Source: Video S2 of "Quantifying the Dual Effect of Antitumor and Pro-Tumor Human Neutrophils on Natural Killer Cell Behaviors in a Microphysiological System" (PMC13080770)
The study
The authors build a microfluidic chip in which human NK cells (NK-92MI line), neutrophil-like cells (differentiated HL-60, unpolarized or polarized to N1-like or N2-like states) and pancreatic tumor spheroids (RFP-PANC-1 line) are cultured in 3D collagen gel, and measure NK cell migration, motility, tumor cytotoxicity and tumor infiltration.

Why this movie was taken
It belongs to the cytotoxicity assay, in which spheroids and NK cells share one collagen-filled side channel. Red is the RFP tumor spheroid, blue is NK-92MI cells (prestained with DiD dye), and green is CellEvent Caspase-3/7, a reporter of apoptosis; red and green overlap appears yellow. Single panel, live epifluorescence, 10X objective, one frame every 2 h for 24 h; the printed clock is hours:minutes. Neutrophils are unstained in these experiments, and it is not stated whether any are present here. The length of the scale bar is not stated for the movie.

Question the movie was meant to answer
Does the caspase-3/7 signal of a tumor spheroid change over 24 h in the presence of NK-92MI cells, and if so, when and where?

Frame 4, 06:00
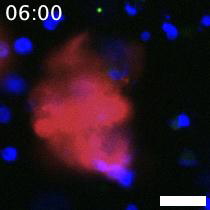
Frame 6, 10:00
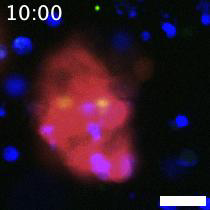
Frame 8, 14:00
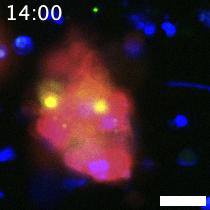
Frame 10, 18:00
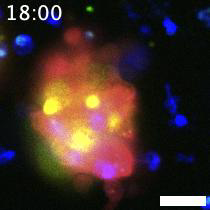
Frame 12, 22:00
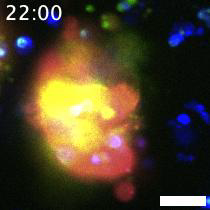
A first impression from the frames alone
The most persistently NK-occupied part of the tumor is among the last to show apoptosis. Frames: DiD lies on or inside the lower tip from 06:00 onward, yet RFP there stays strong with little reporter to 24:00, while the flank and center become almost continuously reporter-positive. Small reporter-positive bodies adjoin NK cells there only at 22:00-24:00. Inference: long residence may mark failed or exhausted engagement, resistant tumor cells, or NK cells at another depth, while brief visits elsewhere may be the productive ones. The NK-poor side lobe also survives, so local tumor resistance is not excluded.

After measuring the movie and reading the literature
NK-crowded tumor lobe stays mostly caspase-dim
In one tumor clump, the lower lobe where killer cells appeared most often lit up least for the death reporter, but this is one lobe in flat images and the link disappears elsewhere in the clump, so it does not show that long contact fails to kill.

What decides the meaning, whether NK cells touched the lobe and whether the same cells stayed, cannot be tested here: the movie is one focal plane, one spheroid, one frame per two hours. Of the tests that can be run, most go against a general link between long NK residence and survival.

The description itself holds. The five tiles with most DiD-positive frames are all in the lower tip. Of the ten most occupied of 75 tiles, eight end dimmer than the median and six are in the dimmest quarter. The lobe averages 0.17 reporter at 24:00, against 0.96 in the flank and 0.74 in the center. But NK signal is heavy only from about 06:00 to 18:00, and strong RFP is a display ceiling, not proof of health.

The link is that one lobe. Seven of the ten most occupied tiles belong to it; outside it only one of three is dim, and the tile correlation is -0.05. Occupancy does not predict the time of reporter onset across the spheroid, and half the tip's 16 tiles turn on by 16:00. In favor, the full-map correlation of about -0.25 is near the extreme of rotated maps, and some rotation tests without the tip still lean the same way although the correlation is near zero. The NK-poor side lobe is also dim.

The idea that brief visits kill found no support: zero of six death foci had unusual NK signal before onset, while two of three visible NK cells passed the same test clearly. Two-hour frames miss shorter visits.

Haze from the bright core accounts for much of the lobe's faint reporter. The late reporter bodies, seven of nine near DiD, could be dying NK cells, which the authors themselves exclude from tumor death. That is inference.

Fig 5A shows this same spheroid, but the paper analyses whole-spheroid averages. Fig S7 shows almost no death without NK cells, so they matter overall. Another Fig 5A spheroid has NK cells and caspase at one pole. The nearest paper opened reports that this NK line commonly holds contacts for over an hour and kills well, so length alone does not mark failure. What is left as new is a map of one lobe.

My reading: true description, unknown cause, most likely (about 65%) coincidence of patchy NK arrival and patchy death.

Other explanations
1. NK cells above or below the lobe (about 18% as main cause). For: one-plane 10X epifluorescence; channel about 140 um high, so depth is available; lobe sharpness changes 04:00-10:00. Against: DiD follows the lobe edge and looks embedded at 10:00-14:00. Undecidable.
2. Failed engagement, resistant tumor cells or tired NK cells (about 12%). For: heavy DiD 06:00-18:00 with low reporter. Against: no rule outside the tip; turnover of NK cells fits equally; the NK line often makes contacts over 1 h and kills well.
3. 'Brief visits are productive': unsupported. DiD within 8 px in the 6 h before onset exceeded random tumor points (null fraction under 0.05) at 0 of 6 re-placed death foci (0.18-0.75); visible NK cells gave 0.027, 0.033 and 0.09, so the test detects 2 of 3 clearly. Weak: visits shorter than 2 h are missed.
4. NK cells dying in the lobe (under 5% as main cause; plausible late side event). For: DiD area falls from 397 to 45-74 px as reporter bodies appear, 7 of 9 near DiD; the authors exclude DiD-colocalised caspase as NK death. Against: departure, tumor debris, or masking would look the same.
5. Display artefact making the whole pattern (under 5%). Clipping makes unmixed DiD negative in yellow areas, but DiD to 10:00 only gives the same rho. Haze does contribute: 20-32 px from the core, lobe 0.146, 0.128 against 0.141, 0.118 outside the tumor.

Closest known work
NEAREST OPENED: PMC5216932. Same line: NK92-MI often holds contacts over 1 h with U-2 OS yet kills more than 20-fold faster than primary NK cells; primary granule kills follow one sustained 10-20 min conjugation, FasL kills short contacts. Differs: 2D, single cells. It speaks against reading long contact as failure. Left as new: only a regional map, one lobe of one spheroid.
PMC8008054 (opened): failure to detach gives prolonged engagement and more cytokine (cited there); antibody-coated targets, minutes.
PMC5562680 (opened): NK-92MI with MCF7; most NK cells in small isolated wells failed to kill in 15 h, first lysis at 391-502 min; warns of z-movement hiding contacts. No spheroid map.
PMC3945532 (opened): contact duration and outcome; 2 lytic events in 205 resting-NK contacts; activated cells hold longer and kill more, again against the claim.
PMC13080770 (source, opened): averages only.
PMC4422268, PMC12520373, PMC8771540: search openings only. PMC4354371 (remembered as failed killing with long synapses): not in the open collection, untested. PMC8764188: opened, no match.

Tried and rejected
Hand-placed tip box, partly outside the lobe early on; replaced by tiles and masked lobe. Saturation script failed on an empty mask. Tile p-values for the whole spheroid (0.003, 0.0005) not relied on: tiles are spatially correlated. First focus test used four foci, one misplaced, without positive control; rerun with six re-placed foci and three visible NK cells. Drift and late clipping as sole cause rejected. Fig 5A stills too coarse for numbers.

